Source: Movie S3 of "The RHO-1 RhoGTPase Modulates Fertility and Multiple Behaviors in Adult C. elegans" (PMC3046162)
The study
The authors raise or lower RHO-1 signalling in C. elegans, using transgenes switched on by heat shock or expressed only in cholinergic neurons, and examine the animals' behaviour. RHO-1 is the worm's single RhoA orthologue.

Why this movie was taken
It records locomotion of animals carrying nzEx95, which expresses C3 transferase, an inhibitor of endogenous RHO-1, in the cholinergic motor neurons. It is for comparison with wild type (the caption refers to Movie S1) and with animals expressing the inhibitor from a heat-shock promoter (another movie). It is a single greyscale view through a stereomicroscope, with no fluorescent marker; worms appear dark on a pale background. A dark bent tool is in view in the last frame; the caption does not mention it. The methods give 10 frames per second for two minutes, but this file has only 316 frames, so its real time scale is uncertain. No clock or scale bar is visible in the frames seen.

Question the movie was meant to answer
How do animals move when RHO-1 is inhibited in their cholinergic motor neurons?

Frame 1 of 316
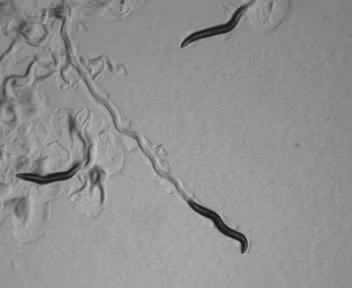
Three worms, at least one of them cut off by the edge of the view, lie on agar; C. elegans crawls by passing bends along its body, but a single frame cannot show whether any of these is moving. Cholinergic motor neurons release acetylcholine onto body-wall muscle on one side and also drive GABA neurons that relax the opposite side. Alternating dorsal and ventral contraction pushes the body against the agar, and the depth of the bends depends partly on how much acetylcholine is released. Earlier work in worms indicates that neuronal RHO-1 promotes this release, partly by inhibiting the diacylglycerol kinase DGK-1, so that diacylglycerol can recruit UNC-13 to synapses (PMC6150489), and that C3 transferase in cholinergic motor neurons lowers it (PMC3280986). C3 inactivates Rho by ADP-ribosylation, so the movie asks whether crawling needs RHO-1 in these neurons.

The motor circuit can still bend the body: the worm at the end of the long track holds several alternating bends, with a sharper hook at its far end, probably the head. The groove running into its other end suggests it has crawled that path, and the groove's shallow waves suggest low-amplitude bending. The other two worms are only gently curved. Speed, direction or paralysis cannot be read here, and whether these bends are abnormally shallow needs wild-type animals.

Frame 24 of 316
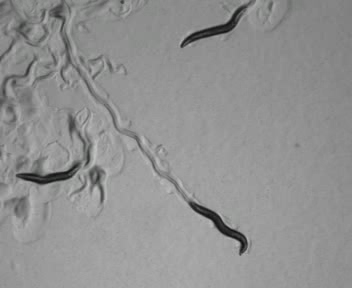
The worms barely travel over this interval. The worm on the long track swings its presumed head a little further round the existing hook and then begins to extend it, while its other end advances along the groove by only one or two percent of body length. The other two worms keep their position and posture.

A worm crawling on agar slips little, so its bends stay fixed on the surface while the body slides through them (PMC2430527). The unmoved bends are therefore no sign of a stalled wave by themselves; the telling fact is that the body hardly slides. Wild-type worms typically crawl at about 0.5 mm per second, roughly half a body length (PMC2430527).

Each picture in this file is held for six frames, so the interval contains four different pictures. It lasts about 0.3 seconds if the pictures were taken at 10 per second, 2 seconds if that is the rate of file frames, or 7 to 9 if the file spans two minutes. A normal pause is possible on any of these. Reduced acetylcholine release under C3 could weaken the drive to body-wall muscle, but stillness does not show that release has stopped, and the track argues against permanent paralysis in this worm.

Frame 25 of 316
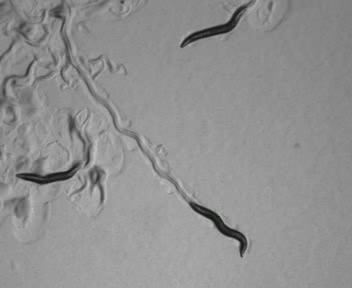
The head muscles of the worm on the long track are still active: from the last picture to this one, the hook at the presumed head opens slightly, with the tip swinging outward and a little forward, partly undoing the earlier inward swing. The bends behind it keep their shape and the other end advances by at most one or two percent of body length, so this is mainly a local head movement. The other two worms do not visibly change.

In C. elegans, motor neurons of the nerve ring drive head and neck muscles, and many of them, such as the SMD, SMB and RMD classes, are cholinergic (PMC4769160); ventral cord motor neurons drive the rest of the body. The opening probably reflects a shift in contraction from one side of the head to the other. If the C3 transgene is active in those head neurons too, it has not abolished their output. Because each picture is held for six file frames, this step may represent anything from about 0.1 to 2.3 seconds, so the nearly still body adds little evidence for a locomotion defect.

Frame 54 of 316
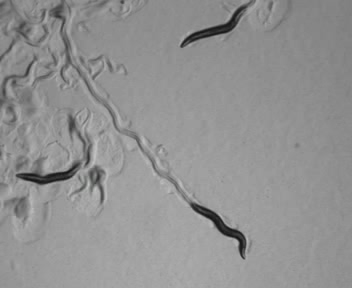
The front of the worm on the long track is slowly starting a bend to the opposite side. Its presumed head straightens out of the old hook, and by the later part of the interval the tip turns outward, forming a small counterbend. The rear end shifts forward by only about one percent of body length along the groove. The head is therefore active while the body hardly follows, at most an extremely slow forward crawl.

The interval lasts about 0.4 seconds if pictures were taken at 10 per second, 2 to 3 if file frames were, or 9 to 11 if the file spans two minutes. A wild-type worm crawling at about 0.5 mm per second (PMC2430527) would cover roughly a fifth of a body length even in the shortest case, so travel is slow on any of these scales, though a pause would look the same. Weaker acetylcholine release onto body-wall muscle under C3 could explain it. The other two worms hold their postures throughout, head included; stillness alone cannot separate paralysis from rest.

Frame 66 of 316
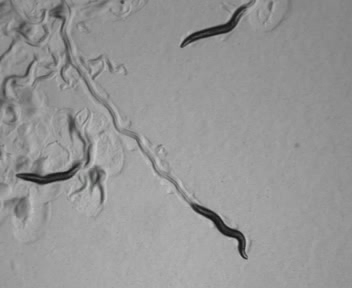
The head and neck muscles of the worm on the long track keep deepening the counterbend that began earlier. The tip curls a little further outward without swinging back, while the neck bend and the mid-body bends keep their places on the agar. The rear end advances by only about one percent of body length. The head is therefore still shaping a bend that the body has hardly started to follow.

In wild-type worms, cholinergic B-class motor neurons drive forward crawling and are thought to sense body bending, so that bending of one region prompts the region behind it to bend the same way (PMC4281349). These neurons should be among those making C3, so reduced acetylcholine release could slow the hand-over while leaving head bending possible. This interval does not show that: it holds only two new pictures, about 0.2 to 5 seconds, and during crawling the older bends would stay put on the agar anyway. A swing of the head during a pause explains it equally well. The other two worms remain still.

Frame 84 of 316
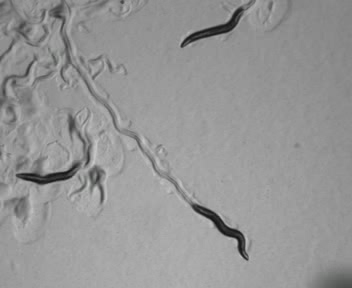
The worm on the long track has almost stopped building its new bend. Its head tip creeps forward by only a percent or so of body length, the counterbend no longer clearly deepens, and the bends behind it hold their shape. The rear end advances by one or two percent, so the body at most creeps along its own path.

Over the movie so far this worm has advanced by only about 7% of body length, which takes about 1.3 seconds if pictures were taken at 10 per second, 8 if file frames were, or 32 if the file spans two minutes. Typical wild-type crawling, about 0.5 mm per second (PMC2430527), would carry it more than half a body length even in the shortest case. Sluggish forward drive, probably from weaker acetylcholine release under C3, gains support, but a pause would look similar. The other two worms stay still.

A blurred dark object, probably the tool seen later, enters beyond this worm's head late in the interval. It has touched no worm and provokes no visible response, so everything so far is unprodded behaviour.

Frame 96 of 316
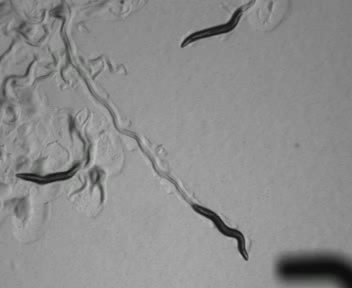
All three worms are effectively still. In the worm on the long track, the presumed head keeps its shallow counterbend without deepening or reversing it, the bends behind it are held, and the rear end shows no advance along the groove. Even the slight creeping of the last interval is no longer detectable. The bent posture is probably held by sustained muscle tone and the agar groove, while the motor circuit passes no new bend backward. With only two new pictures, about 0.2 to 5 seconds, this could still be a pause, so it adds only modestly to the case for weak cholinergic drive under C3.

The tool now reaches in beyond this worm's head, but it is blurred, probably because it is above the agar, and no contact is visible. C. elegans has touch receptor neurons that can trigger movement through command interneurons and cholinergic motor neurons. Without contact, the lack of response does not test that pathway.

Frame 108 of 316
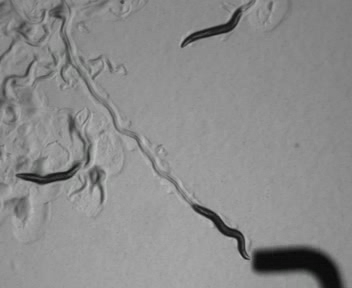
The head muscles of the worm on the long track resume a little activity: the presumed nose curls slightly further outward, deepening the counterbend by only a percent or two of body length, while the neck and mid-body bends hold and the rear end does not advance. The curl starts before the tool's closest approach and turns toward it, so it is probably slow spontaneous head bending rather than withdrawal. The motor circuit still passes no new bend backward.

The tool comes close beside the nose in the last picture of the interval, in sharper focus and so probably nearer the agar, but a narrow gap remains and contact is not evident. In wild-type worms, nose touch excites sensory neurons such as ASH and FLP (PMC4281349), which drive backing through command interneurons and cholinergic A-type motor neurons. No reversal occurs here, but without clear contact this cannot show that C3 blocks that output. The other two worms remain still.

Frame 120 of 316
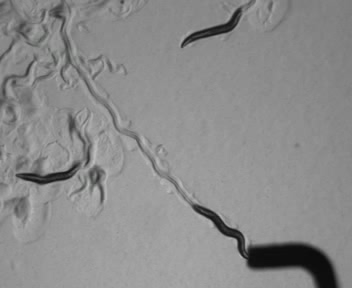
The tool reaches the nose of the worm on the long track, and no response is visible yet. One picture still shows a gap; in the next the tool closes it and covers the nose tip. The neck and mid-body bends keep their shape and the rear end does not shift along the groove, so no backing wave has started. Contact is now likely, but the tool could be just above the nose.

In wild-type worms, nose touch usually triggers backing. Command interneurons such as AVA activate cholinergic A-type motor neurons, which should be among the neurons making C3. Too little acetylcholine release from them could leave a sensed touch without enough muscle drive to start backing. This interval cannot test that: the apparent contact is seen in a single picture, repeated to the end of the interval, so no time has been recorded after it in which the worm could respond. The two untouched worms remain still.

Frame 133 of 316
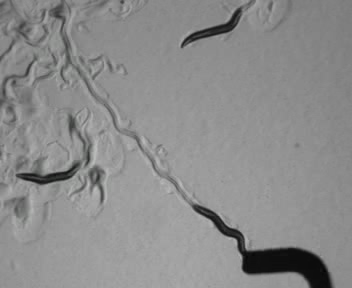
The worm on the long track still mounts no reversal, although the tool now overlaps the front of its head and is in sharp focus near the agar, so real contact is more likely than before. The tool first covers more of the head, then draws back slightly, and the exposed head and neck still lie along nearly the same curve. The mid-body bends do not move and the rear end stays at the same place in the groove. A small withdrawal of the hidden nose would be missed, but no backing wave reaches the visible body.

Three further pictures have passed since apparent contact, about 0.3 seconds if they were taken at 10 per second, 2 if file frames were, or 7 if the file spans two minutes. In the shortest case this may be no longer than an ordinary reaction time, so the missing response cannot yet be called a defect. Weak acetylcholine output from A-type motor neurons remains a plausible cause. AVA itself is cholinergic (PMC4769160), so if the transgene reaches it, the command signal could be weakened too. A touch too light to be sensed is not excluded. The untouched worms remain still.

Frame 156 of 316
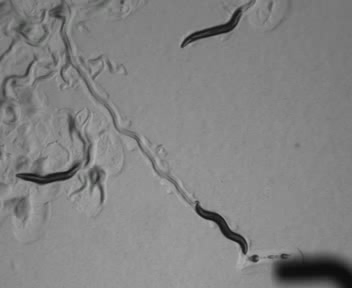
The worm on the long track now begins to withdraw. One more picture shows it still under the tool. Its neck bend then opens and shifts toward the head, the mid-body bends become more regular, and in the next picture a small, thin hook forms at the tail. When the tool lifts, the head lies behind fresh dents in the agar, so the tool had pressed on the surface and an insufficient touch is now less likely.

A bend starting at the tail with others shifting headward fits backing, driven in wild type by cholinergic A-type motor neurons, which can generate the backing rhythm themselves (PMC5780044). C3 has therefore not abolished this output. The tail has shifted only about 5% of body length so far. The tool may have moved the neck passively as it lifted, but the distant tail hook suggests active muscle contraction.

Five pictures pass between apparent contact and the first visible change: about 0.5 seconds if pictures were taken at 10 per second, 3 if file frames were, or 11 if the file spans two minutes. The first would be a prompt response and the last a very late one, so a delay is not established. The untouched worms remain still.

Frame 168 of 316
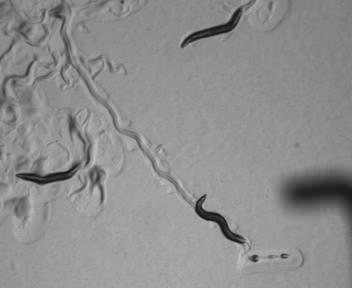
The worm on the long track continues to back away. Its nose pulls clear of the pressed agar by roughly a tenth of body length, while the tail pushes out of the old groove and deepens its hook. The mid-body bends stay almost fixed against the agar while the body slides tailward through them. Relative to the body they therefore move headward, as in true backing. The withdrawing end is blunt and the leading end thin and pointed, which supports taking them as head and tail. The tool is now well away, so passive pushing cannot easily explain this, and A-type motor neurons probably still release enough acetylcholine under C3 to drive a reversal.

The tail advances by about 8% of body length in the first new picture and 6% in the second, so the backing is continuous; the apparent halts are the same picture being held. The speed is about 0.7 body lengths per second if pictures were taken at 10 per second, but only 0.03 if the file spans two minutes. Either way, it is more than ten times the forward creep before touch. The untouched worms stay still, which leaves rest and paralysis unresolved.

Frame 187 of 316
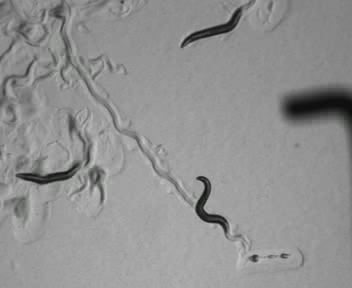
The worm on the long track is now backing steadily, so its motor circuit can sustain a reversal. The tail pushes away from the old groove, straightens its hook, then curls to the opposite side, while the presumed head withdraws by roughly a quarter of body length and leaves a fresh bent track. The older bends keep their places on the agar as the body slides through them, as in true backing.

In wild-type worms, A-type neurons can generate backing rhythm themselves (PMC5780044), and a tail bend that switches sides fits their alternating output. With the tool still clear of the body, acetylcholine release under C3 is probably enough to contract muscle strongly: these bends are deeper than the groove's shallow waves. Backing is at its fastest here, with the body moving about 6 to 9% of its length in every new picture. That would be a brisk escape, about 0.7 body lengths per second, if pictures were taken at 10 per second, but slow, about 0.1, if file frames were. The untouched worms stay still.

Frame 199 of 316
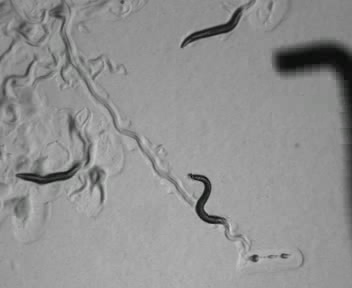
The worm on the long track keeps backing, so the reversal is being maintained well after the tool left its head. The body slides tailward by a little over a tenth of its length along the fresh track. The tail's curl opens as the tip pushes out sideways toward the old groove, and the deep mid-body bends stay in place on the agar. The muscle is therefore still turning contraction into thrust. A-type motor neurons making C3 probably still release enough acetylcholine to sustain this, perhaps with residual active RHO-1 or release that does not depend on it.

The two new pictures each add about 5 to 6% of body length, slightly less than before, so the reversal is beginning to slow smoothly rather than stop and start. That gives no sign of failing cholinergic drive, since wild-type reversals also run down. Absolute speed remains uncertain, because the interval could last from about 0.2 to 5 seconds. The other two worms remain still and untouched.

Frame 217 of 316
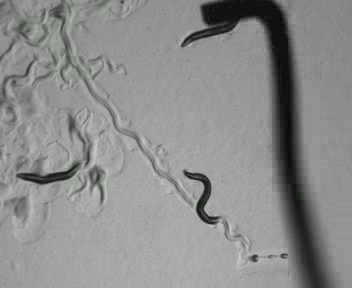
The worm on the long track is still backing without further touch, but more slowly. Its tail tip pushes further out over the old groove and its body slides back along the fresh track by about a tenth of its length over three pictures, while the deep bends hold their places on the agar. A-type motor neurons making C3 probably still supply some drive. The slowing could mean that the escape command is fading, as wild-type reversals also do, or that cholinergic output cannot keep up.

The tool now tests a second worm. It covers the end beside that worm's groove, possibly the rear, then sweeps across it. The free end stays in place and starts no clear travelling bend. The covered half seems slightly displaced and the agar beside it is freshly marked, so contact is likely and the shift is probably passive. Only one further picture has followed the first overlap, about 0.1 to 2 seconds, and the first worm took five pictures to respond, so paralysis cannot be inferred. The third worm, untouched, remains still.

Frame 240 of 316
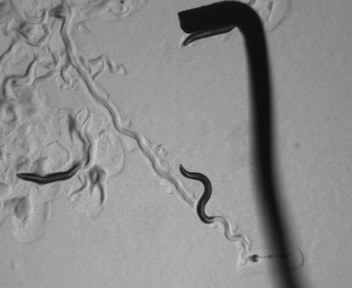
The reversal of the worm on the long track is fading but not over. The body slides back by a bit under a tenth of its length, in small even steps, and the tail tip turns to the opposite side, starting another bend. A-type motor neurons making C3 probably still alternate their output, but each new picture now adds only about 2 to 3% of body length, compared with 6 to 9% at the peak. Fading of the escape command and weak acetylcholine release remain equally plausible causes.

The second worm makes no visible escape while the tool first draws slightly clear of it, then settles along its flank and partly covers it. Its exposed end stays in place, and no bend travels along the visible body. In wild-type worms, body touch excites touch receptor neurons, which drive movement through command interneurons (PMC4281349). Renewed contact here is likely, though the tool could be just above the body. Only three new pictures have passed, about 0.3 to 7 seconds, and the first worm took five to respond, so a response may simply not have started. The third worm, untouched, remains still.

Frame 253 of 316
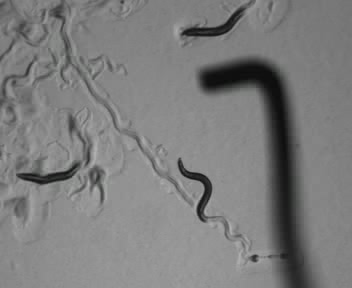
The second worm shows no clear escape after the firmest contact so far. The tool settles over almost all of it for two pictures, then lifts, leaving fresh dents around its free end. That end and the adjoining flank now lie shifted sideways by about 15% of body length, with little lengthwise travel, so pressing or dragging by the tool is the likelier cause. An active bend while hidden cannot be excluded. Sensed touch with too little acetylcholine release from motor neurons making C3 is one explanation, but the worm has been uncovered for only one picture, so a response like the first worm's may still follow.

The first worm's reversal continues weakly: its body slides back by roughly a tenth of its length, evenly over the three pictures, while its tail tip pushes out and turns further to the new side. A-type motor neurons probably still complete a tail bend, but the pace stays well below the earlier peak, so the command or the cholinergic drive is probably fading. The untouched third worm stays still.

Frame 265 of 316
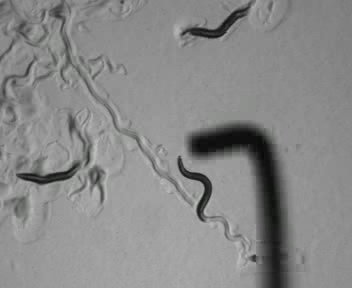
The second worm now bends actively, so the firm contact probably did produce a motor response. With the tool well clear, its mid-body bend deepens and shifts toward the free end, and the body beyond it takes on a more sinuous shape. The free end slides out of the dented agar by about 5% of body length, so the bending already gives a little thrust. Passive pushing cannot easily explain this, though slow elastic recovery after being pressed could contribute. Motor neurons making C3 can therefore probably still contract muscle here. The response may have begun under the tool, so its delay cannot be measured. Which end is the head is uncertain, so I cannot tell backing from forward drive.

The first worm's reversal has almost ended: its tail tip creeps by only a percent or two of body length, while its head and deep bends hold. Fading of the escape command or weak acetylcholine release would both fit. The tool approaches its tail but is blurred and leaves a gap, so tail touch, which in wild type drives forward crawling, is not yet tested. The third worm stays still.

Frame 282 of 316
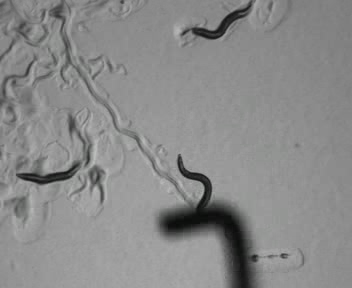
The second worm keeps turning its bends into travel. Its free end pulls further out of the dented agar by roughly 5% of body length, leaving a short track, while the mid-body bend stays almost fixed on the agar and the body slides through it. The tool is far away, so passive pushing or elastic recovery explains this poorly. Motor neurons making C3 probably still release enough acetylcholine for an escape, though a weak one: each new picture adds only 2 or 3% of body length, compared with up to 9% in the first worm's reversal. Forward or backward drive remains undetermined.

The first worm's tail creeps by only a few percent of body length as the tool passes over mid-body, then covers its head. The tool is blurred and may not touch the worm, so the weak response does not test touch-evoked output. The third worm remains still.

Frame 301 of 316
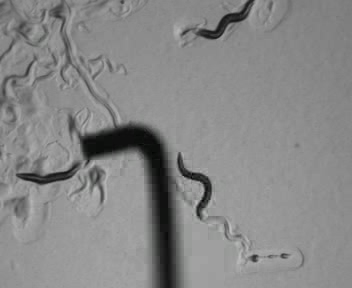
The second worm continues its escape without further touch. Its free end slides back from the dented agar by roughly another 7% of the visible body length over four pictures, while the nearest bend stays fixed on the agar. The bends beyond it become sharper and more numerous, so the body-wall muscles are alternating more strongly. Motor neurons making C3 therefore probably still release enough acetylcholine to sustain the response, although weakly compared with the first worm's reversal.

The first worm has now nearly paused: its tail advances by at most a percent or two of body length, and its head and deep bends hold as the tool sweeps over it, with contact unclear. With its head uncovered, the fresh sinuous track shows that its reversal carried it back by most of a body length. C3 has thus not paralysed it; a faded escape command or weak acetylcholine drive could explain the stop.

The tool now reaches the groove-side end of the third worm, which has not moved, but contact is uncertain and too recent to test its response.

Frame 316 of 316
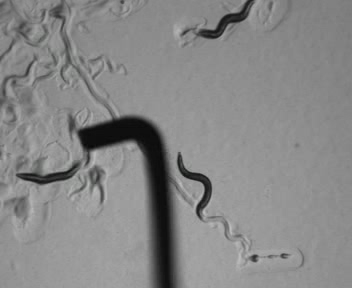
The two touched worms only creep as the movie ends. The second worm's free end still slides back by 2 or 3% of body length with its bends held on the agar, so its escape is fading rather than over. The first worm's tail advances by about one percent, close to its pace before touch. The third does not respond to the tool beside its groove-side end, but contact there remains uncertain and only two new pictures, about 0.2 to 5 seconds, have followed.

Taken together, these animals hardly travel unprompted, yet two moved after probable touch. At its peak, the first worm's reversal covered more than ten times as much body length per picture as its earlier forward creep, and its sinuous track, most of a body length long, shows that coordinated bending survives. Cholinergic C3 therefore probably weakens the spontaneous initiation or upkeep of locomotion rather than abolishing muscle drive, consistent with reduced acetylcholine release. The movie measures no release, and ordinary rest or fading escape commands could contribute. Whether the responses are late, and whether speed and bend depth are abnormal, needs wild-type animals and a reliable time scale.

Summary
Acetylcholine from cholinergic motor neurons contracts one side of the worm's body wall while GABA neurons relax the other, and bends passed along the body push it over the agar. Here C3 transferase inhibits RHO-1 in those neurons. Each picture is held for six file frames, so the file contains only 53 different pictures. It spans about 5 seconds if these were taken at 10 per second, 32 if that is the rate of file frames, or two minutes if complete.

Before touch, one worm slowly bends its head and creeps forward by about 7% of body length, and two stay still. The tool reaches its nose at frame 115; five pictures later, at frame 145, it starts to withdraw. It then backs smoothly, fastest at about frames 157–187, and fades by about frame 265, having covered about 0.8 body length along a deeply sinuous track. A second worm, first touched at about frame 211, bends and withdraws more weakly by about 20% of body length from frame 253 onward. The third stays still, with contact uncertain. Reduced acetylcholine release probably weakens locomotion, as earlier work reports for this inhibitor (PMC3280986), but the movie does not measure release.

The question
The movie answers partly. These animals hardly travel unprompted, but they are not generally paralysed. In frames 1–84 one worm advances about 0.5% of body length per picture, slower than typical wild-type crawling at about 0.5 mm per second (PMC2430527) even on the shortest time scale. In frames 157–187 its reversal covers 6–9% per picture. This contrast of more than tenfold within one animal does not depend on the time scale. RHO-1 inhibition in cholinergic neurons therefore probably impairs starting or sustaining movement while leaving the ability to form bends. Whether the touch responses are late cannot be decided: the same five pictures mean about 0.5, 3 or 11 seconds. In the companion recording 24 hours after heat-shock C3, two worms hardly shift after apparent touch, so neuronal C3 looks milder, though touch was not matched. The other companion recording appears to show only looping adults, so wild type is missing. With only three worms and uncertain contact, speed and bend depth remain unmeasured against wild type. Head and tail are inferred from the track and the tip shapes.

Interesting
1. The first worm bends more deeply in reverse: the direction of its body swings through about 65 degrees before touch and 105–125 degrees during and after backing (frames 24–102, 204–312). Other work describes shallow bends when RHO-1 is inhibited (PMC6150489). Touch may raise cholinergic output, or C3 may affect forward B-type neurons more than backward A-type neurons. Confidence is moderate for the difference, low for the cause. Compare both directions in wild type, and express C3 in each class separately.

2. Touch releases movement that the first worm does not produce unprompted. C3 may spare the evoked command from AVA to A-type neurons while weakening tonic forward drive, or the worm may simply have been resting. Confidence is low to moderate. Deliver measured touches with a known clock while imaging calcium in AVA, A-type and B-type neurons, in C3 and wild-type worms.

3. Before touch, the first worm forms a new head bend while its body advances by only a few percent of its length (frames 25–84). C3 may weaken hand-over of bends between B-type neurons, but bends normally stay fixed on agar during crawling, and a head swing during a pause looks the same. Confidence is low. Track curvature during sustained crawling, and test whether bending one held region bends the next.

